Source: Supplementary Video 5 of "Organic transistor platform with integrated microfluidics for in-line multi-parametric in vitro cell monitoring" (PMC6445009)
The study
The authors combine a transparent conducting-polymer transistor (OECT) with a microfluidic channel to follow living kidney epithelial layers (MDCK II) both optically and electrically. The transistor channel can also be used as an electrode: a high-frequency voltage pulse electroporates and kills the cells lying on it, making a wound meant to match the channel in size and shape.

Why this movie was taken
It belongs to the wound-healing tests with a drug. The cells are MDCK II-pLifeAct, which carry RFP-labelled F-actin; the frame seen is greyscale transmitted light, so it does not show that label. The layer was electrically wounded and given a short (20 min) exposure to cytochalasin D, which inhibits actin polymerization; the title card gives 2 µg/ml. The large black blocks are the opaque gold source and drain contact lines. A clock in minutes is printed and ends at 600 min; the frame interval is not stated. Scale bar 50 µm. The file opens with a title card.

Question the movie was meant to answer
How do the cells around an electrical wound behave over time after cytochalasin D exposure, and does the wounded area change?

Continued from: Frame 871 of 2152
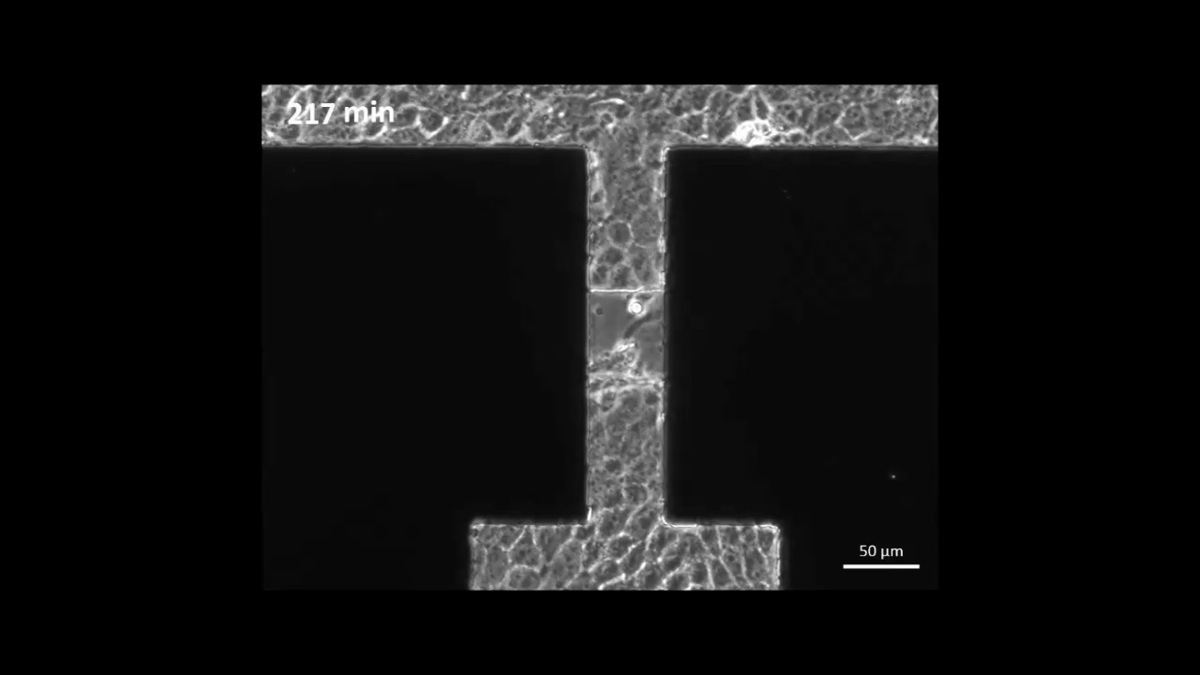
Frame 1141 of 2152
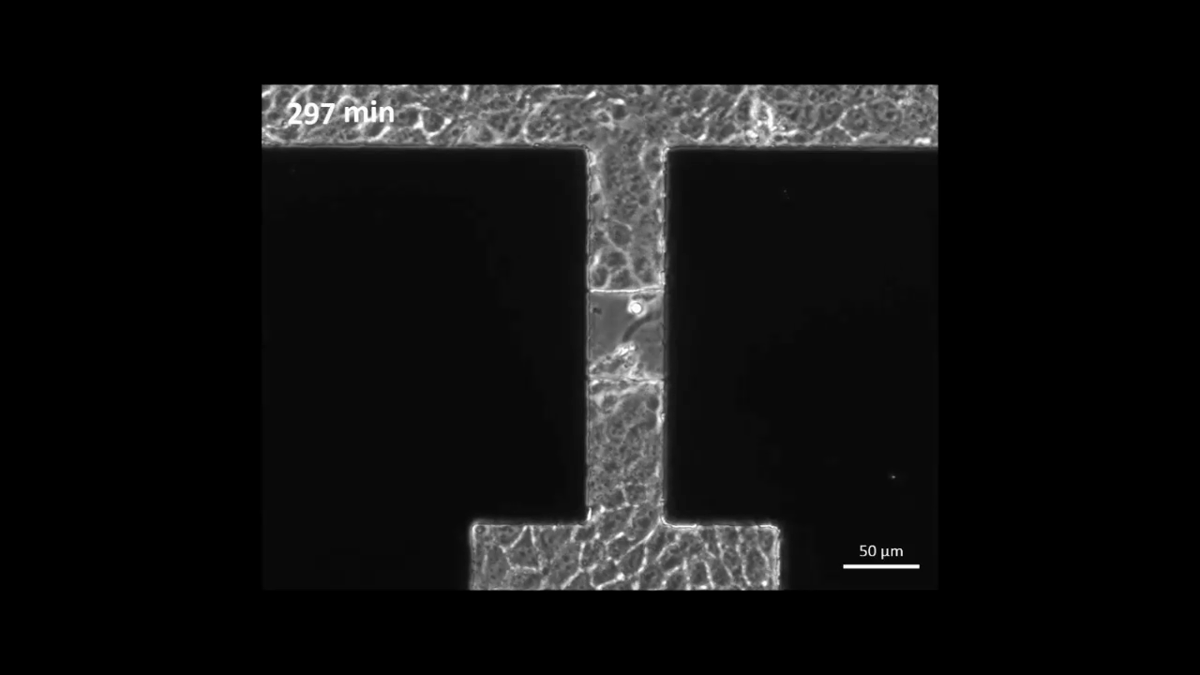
The wound stays open from 217 to 297 min, and its debris-covered side now begins to slip back. The front of the remains on the polymer retreats about 2 µm, and the neighbours' margin behind the channel edge eases back by about 1 µm or slightly more, undoing part of their early advance. Undrugged borders at typical MDCK speeds would gain about 13 to 40 µm in this time. The cells may be unable to hold traction, so that tension in the sheet draws them back; shrinking remains could add to it.

At the straight border no edge crosses, yet the cells rearrange. From about 226 min a cell against the edge becomes clearly wedge-shaped between two long oblique contacts, while cells behind have crept about 5 µm toward the wound since the start. They are probably being crowded against an edge they do not cross.

On the polymer, the remains gain smoother patches with clearer outlines, especially after about 256 min; living cells may lie within them, though dead material settling could look similar. In the intact sheet, the bright mass shrinks, mostly between 243 and 270 min, to granules without a visible hole, but brightens modestly again by 297 min, so the site has not clearly been sealed or cleared.

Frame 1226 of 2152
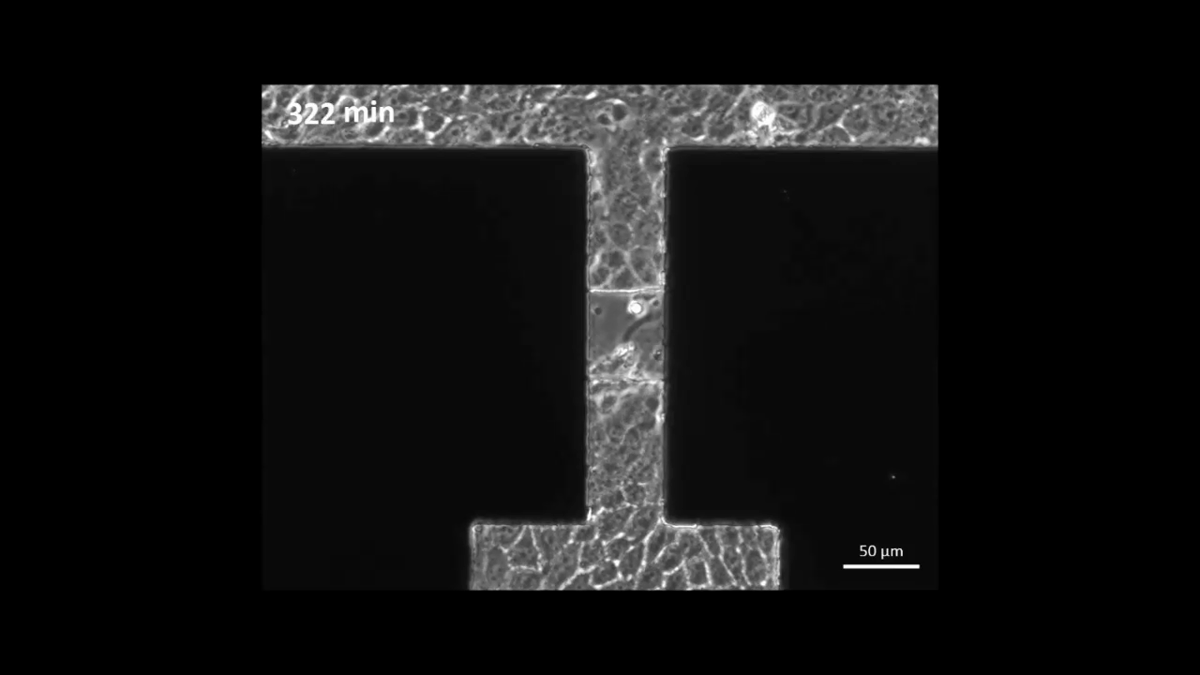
The wound remains stalled from 297 to 322 min: undrugged MDCK borders would typically advance about 4 to 13 µm in this time, yet no edge crosses the straight border. The cells there, including the wedge-shaped one, keep nearly the same outlines and contacts, so the layer is joined but quiet at this edge.

Loose cell remains are drifting over the layer. A refractile cluster sits beside the rounded body at 306 min and is gone within about a minute, too brief for attachment or crawling. Another, about the size of a cell, lies over the border cells at about 316 min and leaves equally fast, with intact contacts where it lay, so it was not a border cell rounding up or dying. A small body lodges near the debris-covered border by about 311 min and stays, which supports the view that the rounded body settled from the medium.

In the intact sheet, the extrusion site brightens strongly from about 306 min and holds a compact, rounded bright body by 322 min. Another cell may be dying there, or remains may have collected on it. No hole is visible.

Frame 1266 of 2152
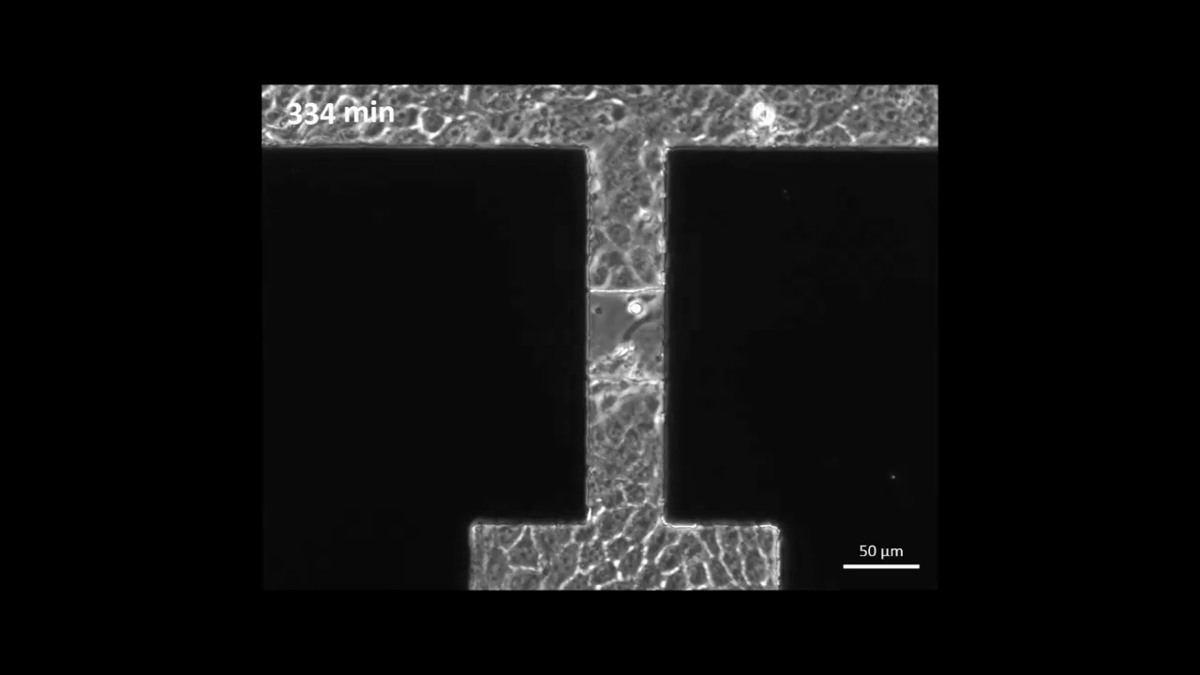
The wound is still stalled from 322 to 334 min, with no cell edge crossing the straight border and the debris front in place. Twelve minutes would bring only about 2 to 6 µm of typical undrugged advance, so this adds little to the case already made. Behind both borders, cells make small changes in outline while keeping their contacts, so the layer remains joined and mechanically active without migrating.

A small refractile body appears over the sheet behind the straight border by 334 min, having been absent at 332 min. That is too abrupt for a cell rounding up in place, so it is probably a loose cell fragment drifting in. The body that lodged near the debris-covered border becomes smaller and fainter, perhaps by partial detachment or breakdown.

At the extrusion site the rounded bright body persists with no hole around it. Its staying put argues against a passing fragment, but attached remains and another dying cell are both still possible.

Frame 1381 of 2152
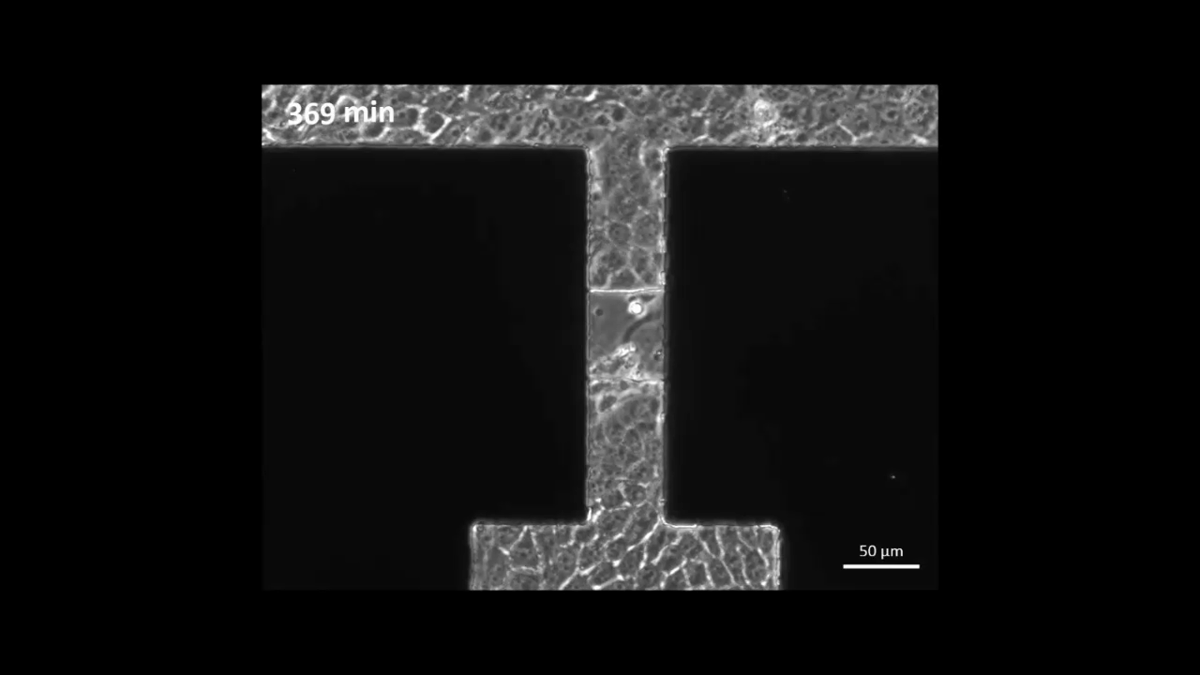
The wound is still stalled from 334 to 369 min: no cell edge crosses the straight border, although undrugged MDCK cells would typically have advanced about 6 to 18 µm. The front of the remains has slipped back a further half micrometre or less, continuing its slow retreat. Cells just behind the straight border rearrange in place. By about 351 min the long oblique contact beside the wedge-shaped cell has shortened and the wedge's apex has dropped toward the edge, so that cell occupies less depth between its rounder neighbours. Junctions are therefore still being remodelled, probably by cortical actomyosin, without that activity becoming traction onto the polymer. Behind the debris-covered border, more cells now show clear polygonal outlines, but such gains have reversed before.

The refractile body over the sheet is gone by 340 min, consistent with a drifting fragment. At the extrusion site, the compact bright body lasts to about 358 min, then dims to a more granular, diffuse form by 369 min. A dead cell has probably begun to break down or its remains have partly detached; no hole is visible, but earlier clearing here was followed by new brightening.

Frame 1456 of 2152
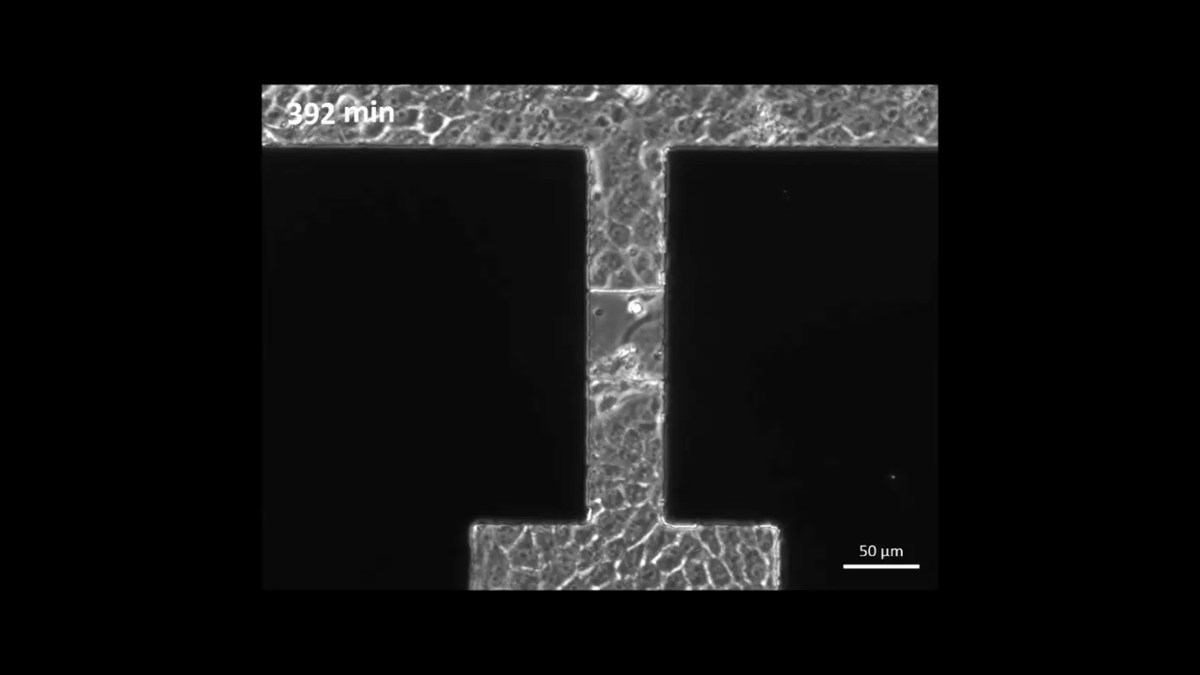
The wound remains stalled from 369 to 392 min: the straight border and the debris front hold position, although undrugged MDCK edges would typically gain about 4 to 12 µm. Just behind the straight border, the contacts around the wedge-shaped cell lengthen and shift but stay joined, so junctional remodelling continues without traction onto the polymer. Behind the debris-covered border, several polygonal outlines blur again, making the clearer contacts at 369 min another temporary gain.

At the extrusion site, a rounded bright part persists to about 376 min, so I called its breakdown too early; by 380 min it has given way to scattered granules. That fits a dead cell fragmenting after losing its membrane integrity, with no visible hole beneath. Elsewhere in the intact sheet, a refractile body becomes evident from about 380 min and is bright by 392 min. Its persistence favours a rounding or dying cell over a passing fragment, but lodged remains or mitosis are possible. A tiny ring-like body over the border cells at 392 min is probably a bleb or drifting vesicle.

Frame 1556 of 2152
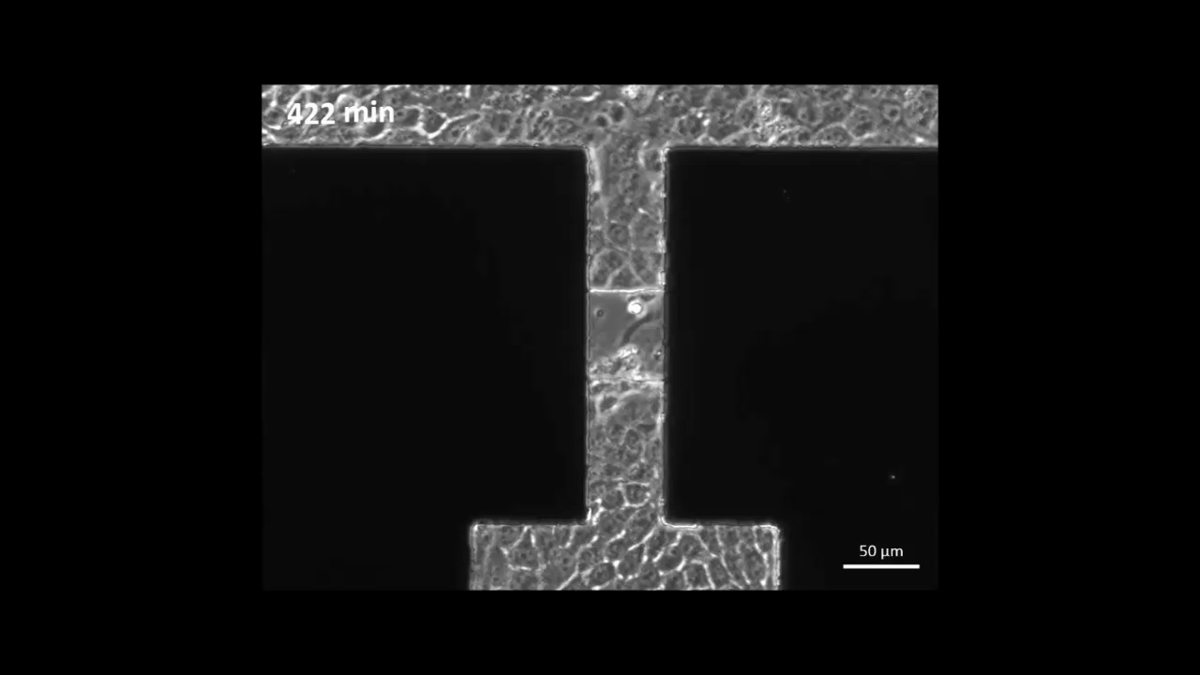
The wound remains stalled from 392 to 422 min: neither the straight border nor the debris front moves, although undrugged MDCK edges would typically gain about 5 to 15 µm in this time. Just behind the straight border, the cells around the wedge adjust their contacts while staying joined. This continues the pattern of junctional remodelling that never becomes a protrusion onto the polymer. Toward the far end of the strip behind the debris-covered border, a few cells gain rounder, sharper outlines, probably through higher cortical tension or a change in height. Earlier gains of this kind have reversed.

The ring-like body over the border cells is gone by 397 min, so a bleb or drifting vesicle remains plausible. In the intact sheet, the newer refractile body persists to about 416 min and is dimmer by 422 min. That duration could suit mitosis, but no daughter pair is evident, so a dying cell or lodged remains stay possible. At the old extrusion site, granules persist without a visible hole, so the remains have not been fully cleared.

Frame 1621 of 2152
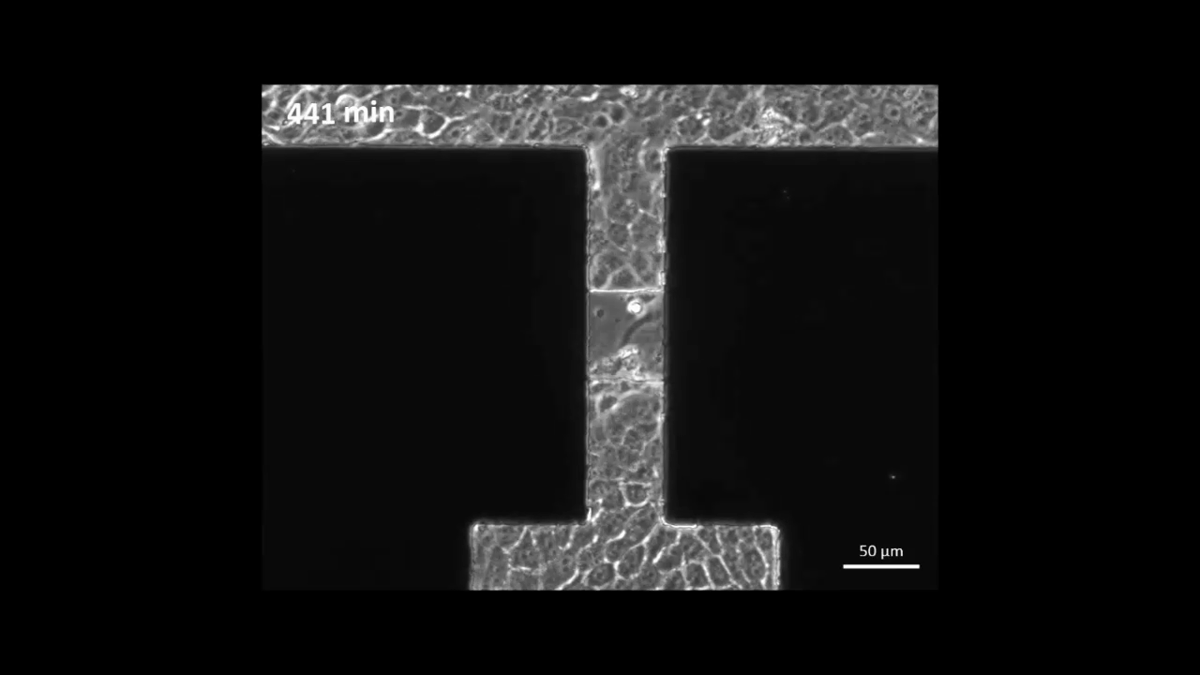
The wound remains stalled from 422 to 441 min: no cell edge crosses the straight border and the debris front holds, although undrugged MDCK borders would typically gain about 3 to 10 µm. Behind the debris-covered border, cells nearest the wound show clearer, broader outlines from about 432 min, while several rounded outlines further back lose definition. The cells are probably redistributing cortical tension or changing height locally; a focus change alone would be less likely to sharpen one group and blur its neighbours. None of this carries the margin forward.

Behind the straight border, the wedge's contacts adjust only slightly and stay joined, so the layer remains cohesive. Small particles appear near the rounded body at 426 and 428 min and do not persist, consistent with drifting fragments, while the rounded body itself still does not spread. At the old extrusion site, granular remains persist without a visible hole, so clearance there is still incomplete.

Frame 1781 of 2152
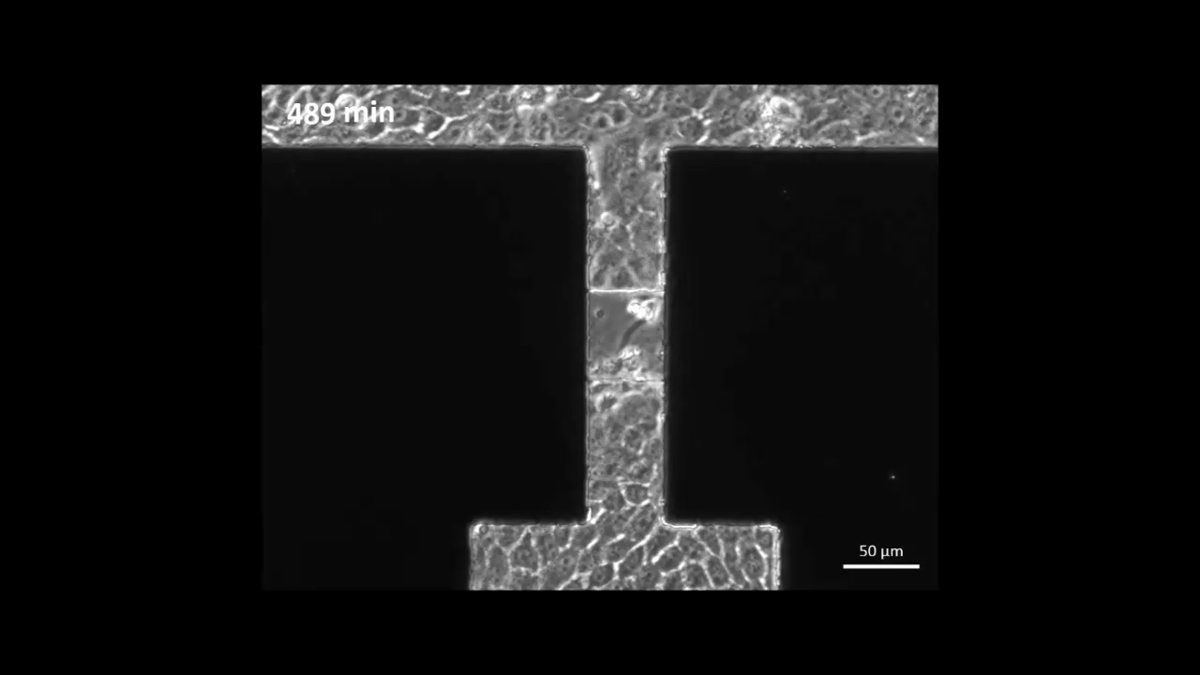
The wound remains open from 441 to 489 min, with no cell edge crossing the straight border, although undrugged MDCK borders would typically gain about 8 to 24 µm. The front of the remains opposite has now slipped back about 5 µm since 217 min, at roughly 1 µm per hour, so most of its early advance is lost; this is a slow withdrawal rather than a complete standstill. Border cells keep adjusting the oblique contacts around the wedge while staying joined, so their junctions remain dynamic without generating advance.

At the old extrusion site, the granular remains give way from about 456 to 465 min to a bulging, bright-rimmed mass roughly 25 µm across by 489 min. Another cell is probably rounding or dying there; swelling or regrouped remains could look similar. A second patch elsewhere in the intact sheet begins to brighten along its rim from about 481 min, perhaps another cell starting to round up. No hole is visible at either place.

Between 481 and 489 min, a refractile cluster joins the rounded body on the polymer, and a small ring-like body appears over the sheet behind the straight border. Their sudden arrival suggests shed cell remains settling from the medium, rather than border cells migrating in. An earlier cluster beside the rounded body left within about a minute, so this one may not be attached.

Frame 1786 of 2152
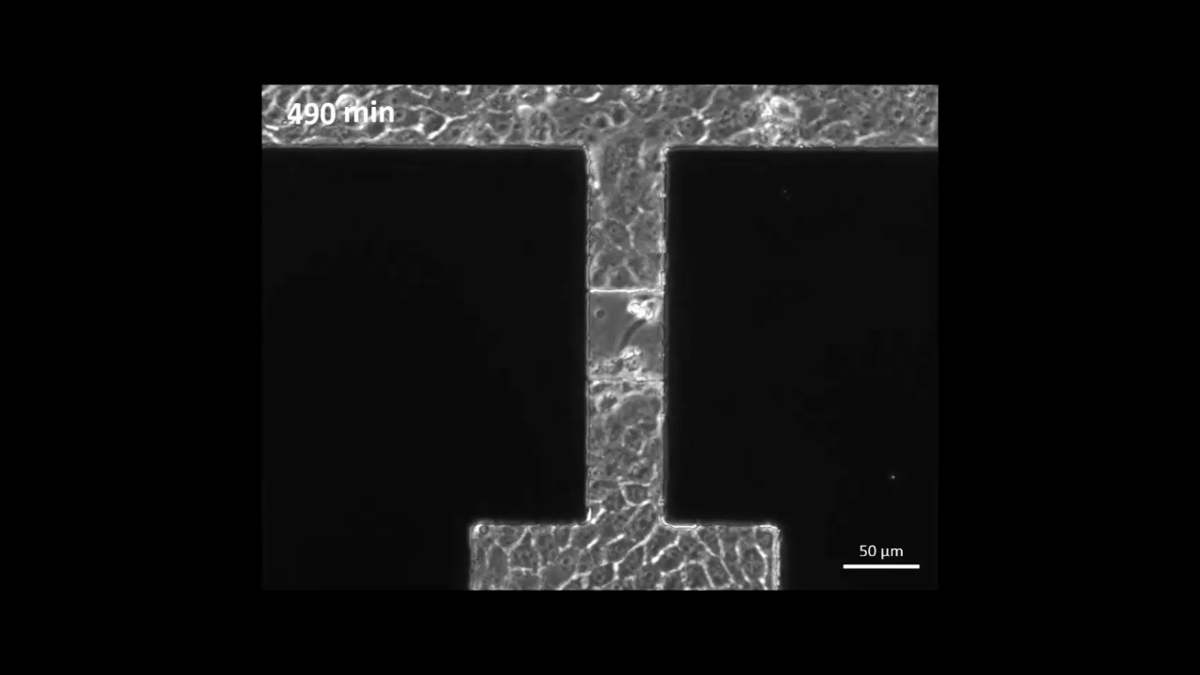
The wound margin holds still from 489 to 490 min, as expected: one minute of typical undrugged MDCK migration would bring less than 1 µm, so this interval adds nothing to the case for a stall.

The one clear change is that the ring-like body behind the straight border disappears within the minute, and the contacts and cell outlines where it lay are intact. That speed, with no scar left in the sheet, favours a vesicle or fragment of a dead cell drifting over the layer rather than a border cell rounding up or being extruded; a bleb that collapsed is less likely, though possible.

The refractile cluster stays beside the rounded body on the polymer, but a minute is too short to tell whether it has attached. At the old extrusion site, the bright-rimmed mass persists with only a slight change in outline, and no hole has opened around it.

